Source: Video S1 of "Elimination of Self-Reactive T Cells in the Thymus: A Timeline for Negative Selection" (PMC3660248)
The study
The authors add a peptide recognised by the F5 T cell receptor to living mouse thymic slices, and use two-photon imaging and flow cytometry to follow how developing T cells (thymocytes) respond during negative selection.

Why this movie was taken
To watch thymocytes in the tissue before and after they meet their peptide. The slice comes from a bone marrow chimeric mouse. Green: GFP-expressing F5 receptor transgenic thymocytes, which recognise the peptide. Blue: CFP-expressing wild-type (polyclonal) thymocytes, the internal control. Lines are trajectories of selected cells only: cyan for F5, magenta for wild-type. One 3D view, in the cortex according to the opening title card. Frames 30 s apart, 30 min in total; F5-specific peptide was added to the perfusion medium at about 13.5 min (probably NP366-374 at 1 µM, as in the matching figure). The methods say peptide takes 2-3 min to reach the sample through the tubing. Scale bar 30 µm.

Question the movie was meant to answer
Does thymocyte movement change after the peptide is added, in which of the two populations, and how soon?

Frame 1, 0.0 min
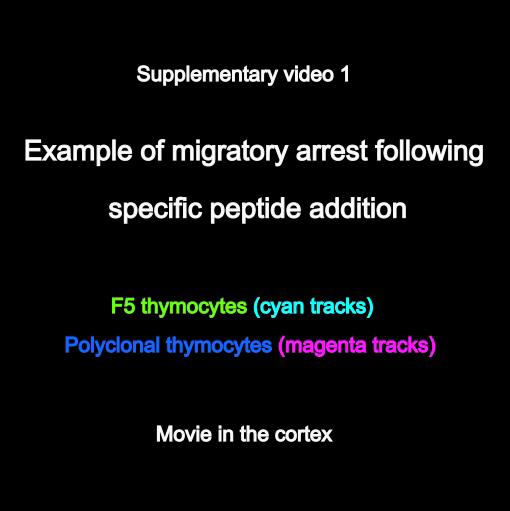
The thymic cortex is where immature T cells, mostly CD4+CD8+ double-positive thymocytes, test newly made receptors. Other work shows that they crawl through a meshwork of cortical epithelial cells with scattered dendritic cells, typically at a few micrometres per minute in wandering paths, sampling self-peptides on MHC. Weak recognition supports survival and positive selection. Strong recognition raises calcium, which can halt the cell and hold it against the presenting cell, and sustained signalling can lead to death.

Here F5 thymocytes (GFP) carry a class I-restricted receptor for an influenza nucleoprotein peptide, presented by H-2Db. Without that peptide they should patrol much like their wild-type neighbours (CFP), whose varied receptors should almost never recognise it. Added peptide can load onto MHC already on cell surfaces, without needing uptake and processing, so a response could come within minutes of its arrival. If only F5 cells stop, the cause is receptor recognition; if both slow, failing tissue or a perfusion disturbance becomes more likely.

This frame is only a title card. It places the movie in the cortex and announces migratory arrest, but shows no cells, so the thymocytes' starting motility, and the arrest itself, remain to be seen.

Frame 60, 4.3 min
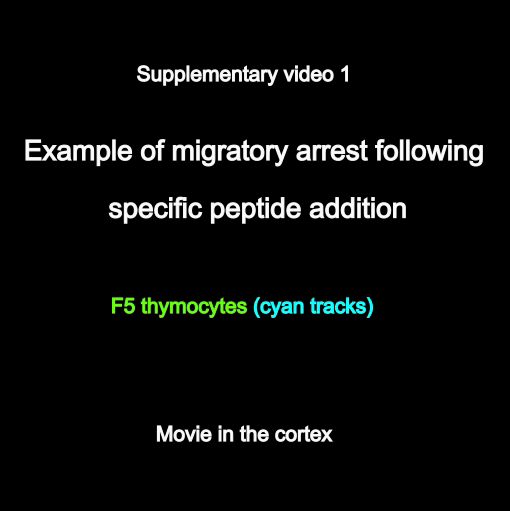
No thymocyte is visible yet: the title card is still up, and the missing polyclonal line is only a caption change, so it says nothing about the wild-type cells. The 4.3 min label probably counts title frames rather than time in the slice, so it should not be used to time the response to peptide.

The biological question is still the starting state. Before peptide arrives, both F5 and wild-type cells should crawl through the cortex, because weak contacts with self-peptide on MHC rarely hold a thymocyte for long. A few cells of either type may pause anyway, since thymocyte speed is naturally uneven. Arrest will therefore be convincing only if many F5 cells that were moving stop and stay stopped while wild-type cells beside them keep travelling.

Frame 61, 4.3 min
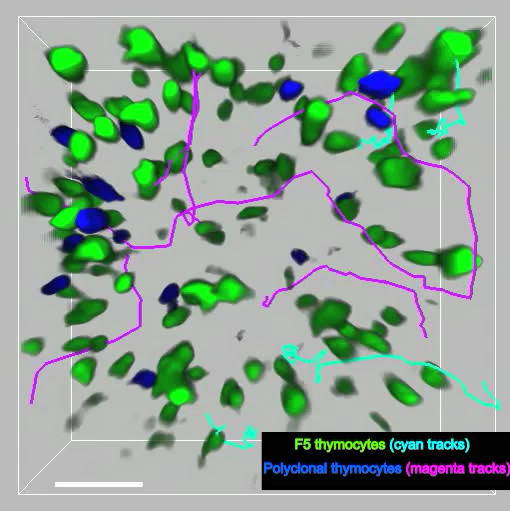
F5 and wild-type thymocytes now appear mixed through the same cortical tissue, so both should meet the same stroma and the same perfusion, as an internal control needs. Many cells of both types are elongated, as crawling thymocytes usually are, although one still cannot show movement.

The drawn paths probably summarise the whole recording, since they extend far from any cell of the matching type. Tracked wild-type cells make long, turning excursions of many cell lengths, with only small loops. Each tracked F5 cell also has a travelled stretch, but it includes a knot about a cell's width or less across, where the cell evidently jittered in place. That fits F5 cells able to crawl and then held, probably by strong receptor signalling and adhesion to a peptide-presenting cell. However, the lines carry no time or direction here, and the cells were hand-picked, so whether the knots follow peptide arrival remains open.

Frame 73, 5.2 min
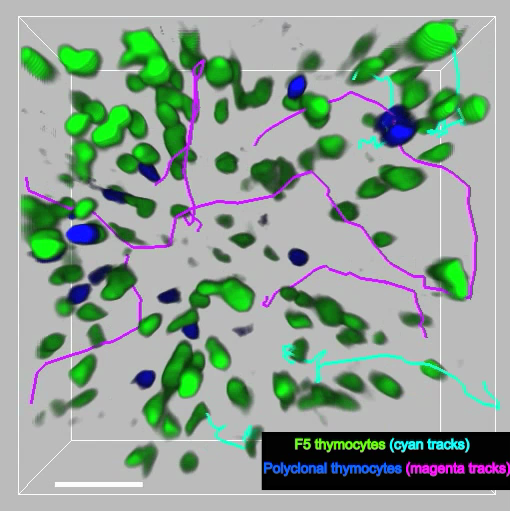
Both populations are crawling, which gives the starting state the experiment needs. Many F5 cells have shifted and reshaped, and some near the upper edge of the group now line up in an elongated chain, perhaps following the same stromal path. Wild-type cells travel too: one slips past F5 neighbours by about a cell length or more, and another extends with a thin tail, as expected of an actin-driven front pulling a contracting rear. Weak contacts with self-peptide therefore seem too brief to hold most cells.

Motility is uneven, since two wild-type cells stay almost in place while others move. Such pauses occur without any F5 peptide, so a lone stationary F5 cell later would mean little.

The drawn paths do not lengthen as cells move, which supports their being whole-recording summaries. This is probably the first minute of imaging, well before peptide arrival, so the F5 knots remain unexplained.

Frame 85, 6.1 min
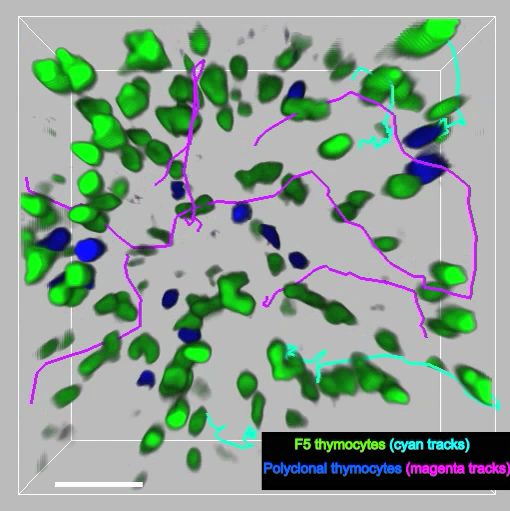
Both populations are still patrolling, with no sign of arrest in either. One wild-type cell advances by roughly a cell length or more in two steps, changing from elongated to compact. A wild-type pair that overlapped now shows as two separate bodies moving apart, probably cells on neighbouring routes, since nothing seen here shows a division. F5 cells also keep reshaping and changing neighbours.

An elongated F5 cell now lies at the outer end of the long F5 path, far from that path's knot. If it is the tracked cell, it has yet to make the straight run and reach the knot, which would put crawling first and confinement later. That supports arrest as a later event, but the match is tentative.

Several wild-type cells barely shift while others travel, so pausing is part of normal motility. Others vanish or appear, most likely by crossing the imaged depth, so disappearance should not be read as death.

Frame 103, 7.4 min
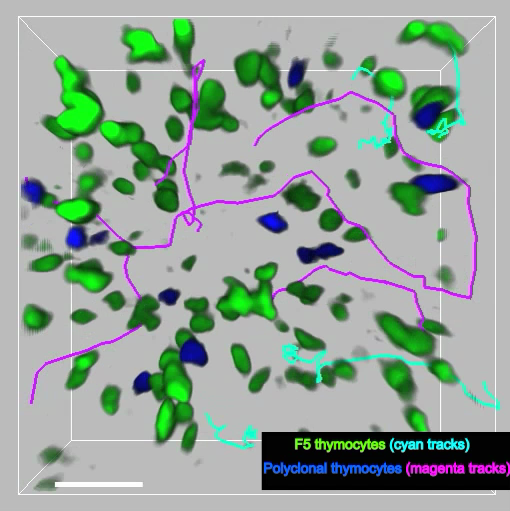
Both populations are still patrolling, well before peptide should arrive. The fastest clear mover is a wild-type cell at the side of the group: it steps past a bright F5 cell in one consistent direction and ends more than a cell length away, roughly 18 µm in about 1.5 min. Such persistence suggests a stable front-rear polarity that brief self-peptide contacts do not break. Another wild-type cell stretches out from a rounded shape, probably renewing its leading edge after a pause.

F5 cells stay similarly mobile: a chain of them keeps shifting and realigning, perhaps along shared stroma. An F5 cell sits part-way along the long F5 path, still short of its knot, but one was already near there before this interval, so it need not be the cell seen earlier at the path's outer end and says little about the order of crawling and confinement.

Yet an F5 cell and two wild-type cells hardly shift, so both populations have a baseline of pausing that peptide-driven arrest must exceed.

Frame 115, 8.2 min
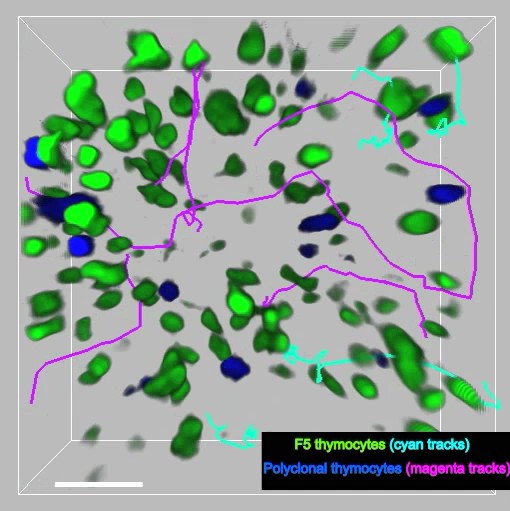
Both populations are still patrolling, so this interval still describes pre-peptide behaviour. Two wild-type cells each advance about 15 µm in roughly a minute: one pulls clear of the large F5 cluster low in the tissue, and a central one keeps a steady heading. Such persistence probably reflects stable actomyosin polarity.

F5 contacts remain short-lived. Two F5 cells joined in an arch separate; one moves off about 10 µm with a trailing tail, while its compact partner stays near the far end of another F5 path. The branched central F5 cluster also comes apart, so these contacts look like brief encounters.

Pausing persists too: at least two wild-type cells barely move. The extra wild-type body at the tissue edge probably entered the imaged volume, since no division is resolved.

Several F5 cells now mingle along the long F5 path, one of them near its outer end, so the tracked cell cannot yet be singled out with confidence.

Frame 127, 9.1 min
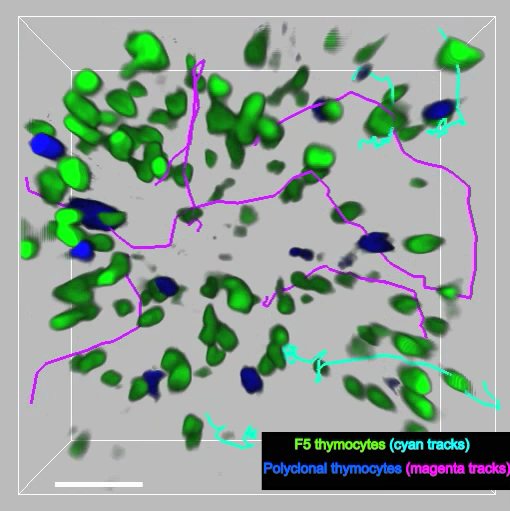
Both populations are still patrolling, and the F5 cells are moving freely before any peptide is expected. One bright F5 cell near the top of the group runs about 13 µm in roughly a minute. Another peels away from the wild-type cell it had overlapped, while that cell shifts much less, and a large elongated F5 mass low in the tissue resolves into separate bodies. F5 cells therefore still touch and release neighbours, as expected when self-peptide engagement is too weak to hold them.

The central wild-type cell sprints about 20 µm, keeping its heading. It passes close to a drawn wild-type path, but proximity alone does not make it the tracked cell. A large elongated wild-type cell also advances along another path. Such bursts well exceed typical average speeds, which also include pauses like those of two wild-type cells that barely shift here.

A few F5 cells, including one on the outer long F5 path, also move little, so slow F5 cells exist without peptide. A wild-type cell that dwindles and vanishes probably left the imaged volume.

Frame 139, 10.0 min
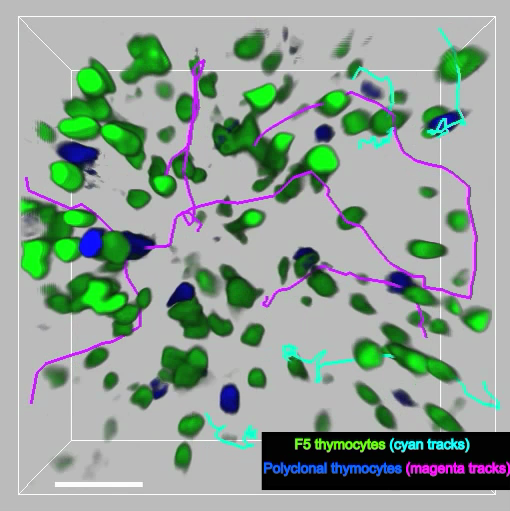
Both populations are still patrolling, so the pre-peptide baseline holds. The large elongated wild-type cell at the tissue edge advances about 19 µm in roughly a minute, faster in the first half than the second. It follows a drawn wild-type path, so it is probably that path's tracked cell. The central wild-type runner also covers about 15 µm, but now turns sharply after coming up beside an F5 cell, probably by re-forming its leading edge in a new direction. It sits near two drawn paths, so it cannot be assigned to either with confidence.

F5 contacts remain releasable: a bright F5 pair low in the tissue comes apart, one member crawling about 9 µm away, and a wild-type cell leaves its overlapping F5 neighbour. The outermost cell on the long F5 path moves about 7 µm inward, consistent with an early run toward the knot.

Several F5 cells, including a bright central one, barely shift, so F5 pausing without peptide is common.

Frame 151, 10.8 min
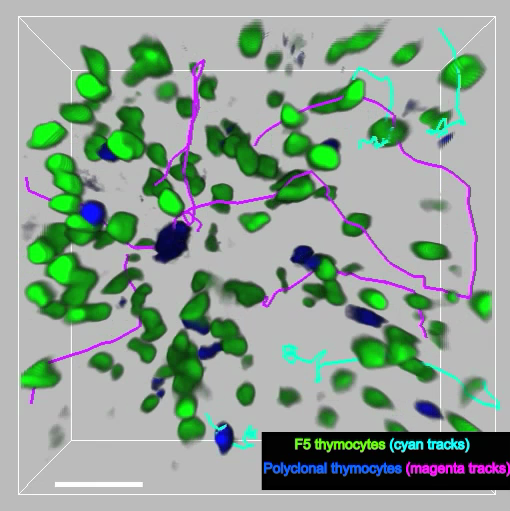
Both populations are still patrolling, and wild-type motility is widespread rather than confined to a few runners. The large wild-type cell at the tissue edge slides past an overlapping F5 cell, covers about 13 µm in under a minute, and swings its long axis toward the next bend of the drawn path, which supports its being that path's tracked cell. A wild-type cell low in the tissue moves a similar distance in two even steps.

The central wild-type runner keeps its new heading for about 16 µm and crawls off both nearby drawn paths, so it is probably not one of the tracked cells.

F5 cells still crawl too: a bright one near the top moves about 13 µm on a steady heading. Yet several bright F5 cells, including the persistent central one and a cell on the long F5 path, stay put, as does one wild-type cell beside F5 neighbours. Before peptide, F5 cells therefore already mix moving and paused states, so arrest must show as loss of the movers.

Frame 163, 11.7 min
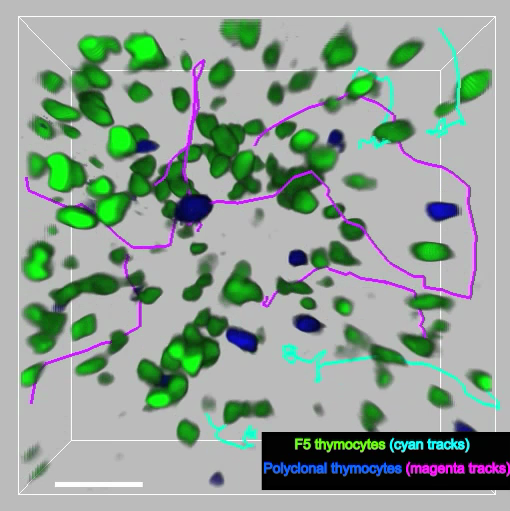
Both populations are still patrolling, with no F5-specific slowdown. An elongated wild-type cell crosses open cortex on one heading, covering about 19 µm in under a minute in two nearly equal steps, as expected of a stable leading edge. The large wild-type cell covers about 15 µm and turns as the drawn path bends, which strengthens its match to that track; redirecting its actin-driven front while still moving would explain a turn without a stop.

One wild-type cell emerges from behind a bright F5 cell and moves roughly 13 µm away while the F5 cell stays put, so their overlap did not hold it. F5 groupings remain fluid too: the crowded group on the long F5 path loosens, leaving an elongated F5 cell lying along it.

Yet several F5 cells, including one next to a track's knot, barely shift, as does one wild-type cell. A cell sitting near a knot before peptide is therefore not evidence of arrest. Wild-type cells that appear or vanish probably crossed the imaged depth.

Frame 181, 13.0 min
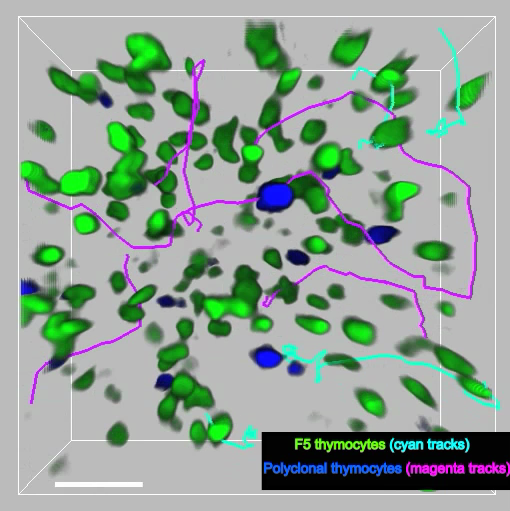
Both populations are still patrolling. Counting 30 s steps, this is only about 10 min into imaging, so peptide addition is still ahead. The large wild-type cell follows its drawn path for about 28 µm in three lengthening steps, stretching and then becoming compact. It is probably extending an actin-driven front, then contracting its rear.

A wild-type cell on the opposite side runs about 22 µm, fastest in the middle step, then nearly stalls, so crawling is bursty without peptide. Two other wild-type cells converge, overlap and separate within a minute, fitting a brief pass, although they could have reversed.

F5 cells also remain mobile: the bright F5 mass low in the tissue draws out and spreads inward, probably as a cell streams out of the cluster. A bright F5 cell now sits on the short low F5 path, short of its knot, so it may be that track's cell. Some F5 cells, and one central wild-type cell, stay paused.

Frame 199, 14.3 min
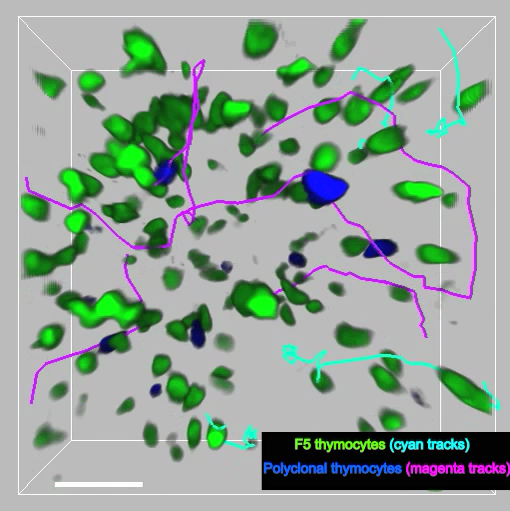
Both populations are still patrolling, and F5 cells show no sign of arrest. By 30 s steps this is about 11.5 min into imaging, so peptide is probably still about 2 min from being added.

The large wild-type cell again follows its drawn path, covering about 22 µm around an arch-shaped bend while passing close to F5 cells, so contact neither halts nor redirects it. At the tissue edge another wild-type cell runs about 20 µm inward along a second path, more than half of it in the first step, and is probably that path's tracked cell. Its slowing shows that deceleration without peptide is normal. Two central wild-type cells barely travel.

F5 groupings also keep rearranging: a large mass near the edge shifts inward, and a bright branched cell beyond the large wild-type runner straightens into an elongated form. The F5 cell on the short low path moves only about 2–3 µm and remains short of its knot, so it is paused but not yet informative about arrest.

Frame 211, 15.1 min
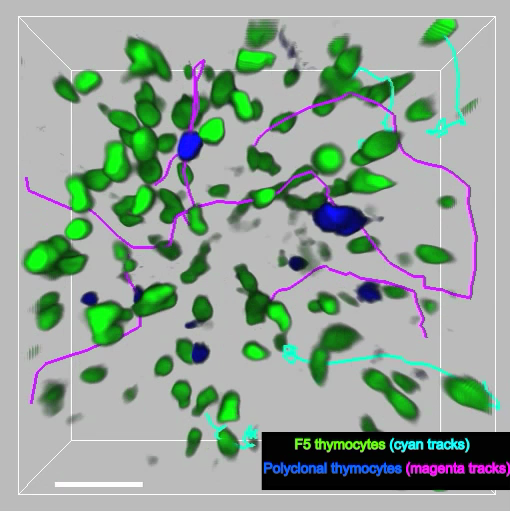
Both populations are still patrolling, now about 12.5 min into imaging by 30 s steps, so this may be the last interval or two before peptide is added. F5 crawling remains vigorous: a bright elongated F5 cell runs about 16 µm inward and accelerates. The branched F5 mass low in the tissue splits into two separate bodies, so self-peptide contacts still release.

The F5 cell on the short low path resumes crawling, about 5 µm toward its knot, so its earlier stillness was a pause. Another F5 cell now enters the imaged volume at the outer end of the upper-corner F5 path. If it is the tracked cell, its run and knot lie ahead.

Wild-type cells travel too. One follows its drawn path around a bend for about 22 µm, while a cell among the upper F5 crowd starts up another path, accelerating over about 12 µm. A central wild-type cell stays paused.

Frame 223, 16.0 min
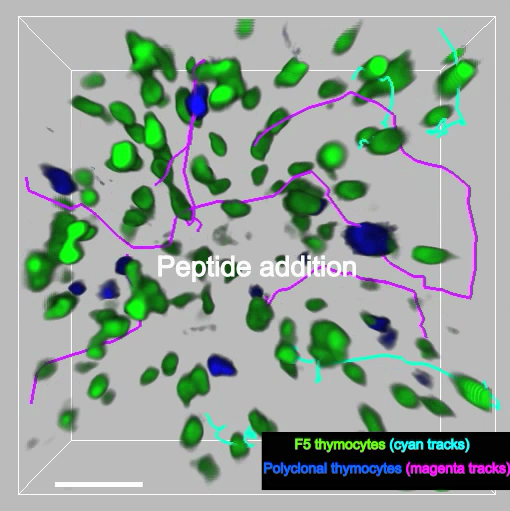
Both populations are still patrolling as peptide enters the perfusion, so this is the last baseline rather than a response. By 30 s steps this is about 13.5 min into imaging. Peptide should take another 2–3 min to reach the slice, then must bind H-2Db before F5 receptors can see it.

An F5 cell follows the upper-corner path inward for about 16 µm, slightly faster in the second step. That strengthens its match to the tracked cell and puts its run before its knot. However, another F5 cell already lies by that knot, and a third appears to crawl onto the long path's knot, so position alone still cannot reveal arrest. The F5 cell on the short low path creeps about 4 µm.

Wild-type cells keep travelling: one climbs its drawn path for about 15 µm, and the large runner slows over about 12 µm. That ordinary deceleration cannot be a peptide effect. Another wild-type cell enters the imaged volume at the edge.

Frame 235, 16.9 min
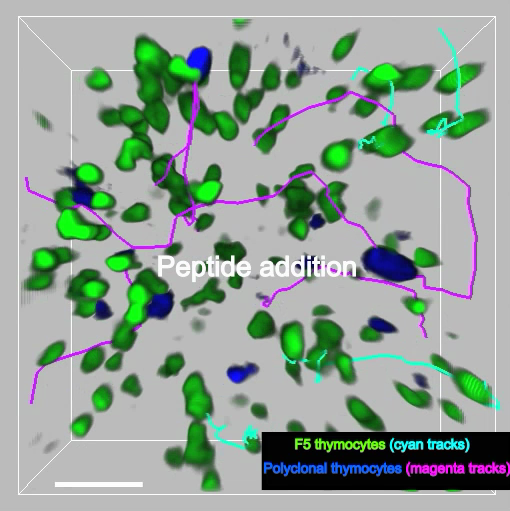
Both populations are still patrolling. By 30 s steps this is only about a minute after peptide addition, so peptide is probably still in the tubing and lasting F5 receptor engagement is not expected.

Wild-type cells remain vigorous. One crosses the F5 cluster for about 18 µm in two similar steps, if I have followed the same cell. The upper cell climbs about 12 µm, then only about 3 µm as it nears where its drawn path doubles back, probably slowing to repolarize. The large runner covers about 11 µm, speeding up, so its earlier slowing was transient.

F5 cells also keep crawling and reshaping. On the upper-corner path one advances about 15 µm to the knot's edge, while the short-path cell creeps about 4 µm into its knot. Both seem to arrive before peptide, so arrival is not arrest; the test is whether they stay confined.

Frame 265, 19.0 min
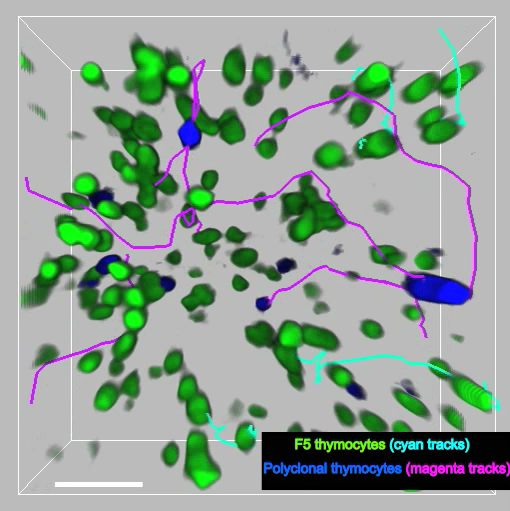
F5 thymocytes stop almost together, right at the start of this interval, while wild-type cells keep crawling: this is the peptide-specific arrest. The share of F5 cells shifting less than 3 µm in 30 s jumps from roughly 55% to over 90% in one step, about 1–1.5 min after addition, and stays near 90%. Every quarter of the field slows at once, so peptide probably loads H-2Db throughout the cortex within one interval. That is sooner than the expected 2–3 min delivery, so the marked addition time or the tubing delay may be approximate.

In the study's separate calcium movie, one F5 cell's calcium jumped as it stopped, about 2 min after peptide. Calcium is not reported here, but similar signalling probably halts these cells. A few F5 cells still rearrange.

Wild-type motility argues against failing tissue. The upper cell stalls, then retraces its path for about 22 µm, confirming the repolarization I suspected. The large runner nearly stops midway, then resumes, so a brief stop in one cell cannot by itself indicate recognition.

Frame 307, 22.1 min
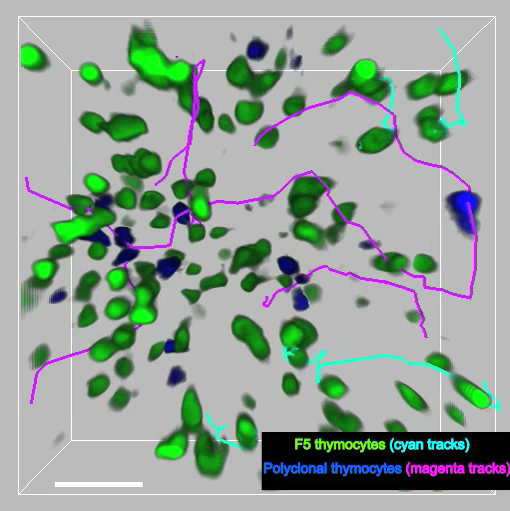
F5 cells remain held in place while wild-type cells keep crawling, so the arrest is lasting rather than a brief pause. By 30 s steps this spans about 3.5 to 7 min after peptide addition, and roughly nine in ten F5 cells still shift less than 3 µm per 30 s. F5 cells at the short low path's knot and the upper-corner knot reshape and shift by only a few micrometres. Continued F5 receptor signalling against peptide on H-2Db is probably weakening crawling polarity and strengthening adhesion to the presenting cell.

The hold is not absolute. F5 cells low in the tissue and in the branched central cluster still rearrange and separate, and some bright F5 cells were already still beforehand, so their stillness adds little.

Wild-type cells provide the control. The large runner pauses, rounds the bend and climbs its path, ending about 30 µm away after 3.5 min. The upper cell covers a similar distance past a stationary F5 cell. General tissue failure therefore looks unlikely.

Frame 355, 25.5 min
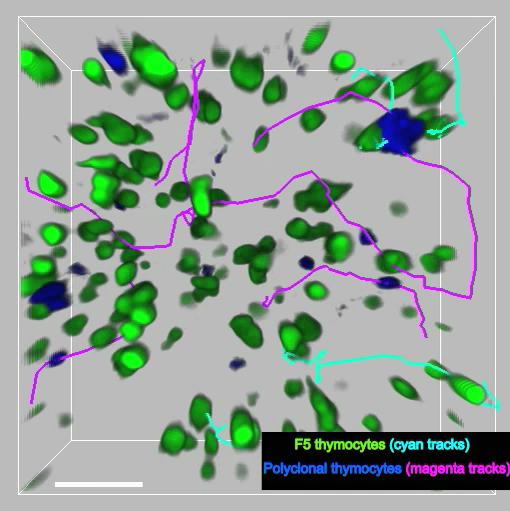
Peptide-specific arrest persists, with F5 confinement now lasting to about 11 min after addition. F5 cells at the low and upper-corner knots stay put, as does one on the long path, while another by the upper path's knot shifts only a few micrometres. This sustained confinement fits continued receptor signalling, probably with raised calcium and firm adhesion to peptide-presenting cells. The F5 cells remain intact, and death would not be expected this soon.

The large wild-type cell gives the clearest comparison: it ends about 34 µm farther along its path and comes up against that confined F5 cell. Sharing the location does not stop it, so the difference probably lies in receptor recognition. Another wild-type cell crawls about 20 µm, slowing on the way.

Arrest is still incomplete. A bright F5 group among the crowded cells breaks apart, the lowest cluster rearranges, and a bright upper F5 cell shifts about 8 µm, mostly late. Some may be unengaged, or reshaping while tethered.

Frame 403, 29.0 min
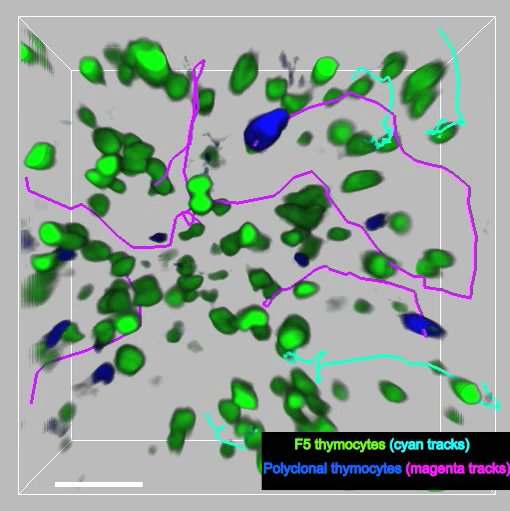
Selective F5 arrest persists to about 15 min after peptide addition, while wild-type motility stays strong, which fits continued receptor signalling and adhesion rather than failing tissue. F5 cells at the upper-corner and long-path knots still shift only a few micrometres.

The large wild-type cell gives the sharpest control: it leaves the F5 cell it had come up against, elongates, and crawls more than 50 µm along its path in 4 min, with its fastest steps in the last 1.5 min. That contact did not hold it, while F5 cells remain beside that knot. A second wild-type cell is nearly still for about 1.5 min, then runs roughly 18 µm to near its path's end, so its stop was a reversible pause.

Arrest is not uniform. The bright F5 cell that lay over the short low knot moves about 11 µm away, exposing a dimmer F5 cell still at the knot, so neighbours at the same spot behave differently. Other F5 clusters rearrange, perhaps because some cells are not yet, or no longer, firmly engaged.

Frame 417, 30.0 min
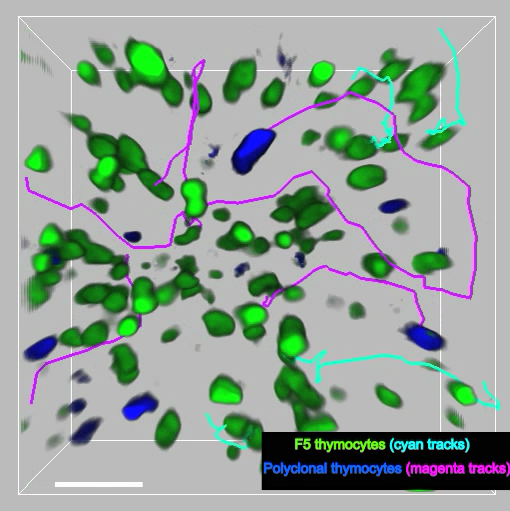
F5 cells remain largely held while wild-type thymocytes crawl on, so the recording ends with arrest selective for the receptor that sees the peptide. F5 cells at the upper-corner and long-path knots shift only about 2 µm yet still stretch and change shape, which suggests a cell tethered to its presenting partner rather than one that is dying. A bright F5 cell above the short low knot slides about 6 µm, so arrest remains incomplete.

Several wild-type cells each move about 7–9 µm in a minute. The large runner slows from its previous sprint but keeps going, and the other tracked wild-type cell pauses near its path's end. A bright wild-type cell low in the tissue appears only in the second step, probably entering the imaged depth.

This is about 16 min after addition, and nearly nine in ten F5 cells still shift less than 3 µm per 30 s, so the hold has not visibly loosened. Pre-peptide pauses mean that no single still cell proves arrest; the loss of movers across the population does.

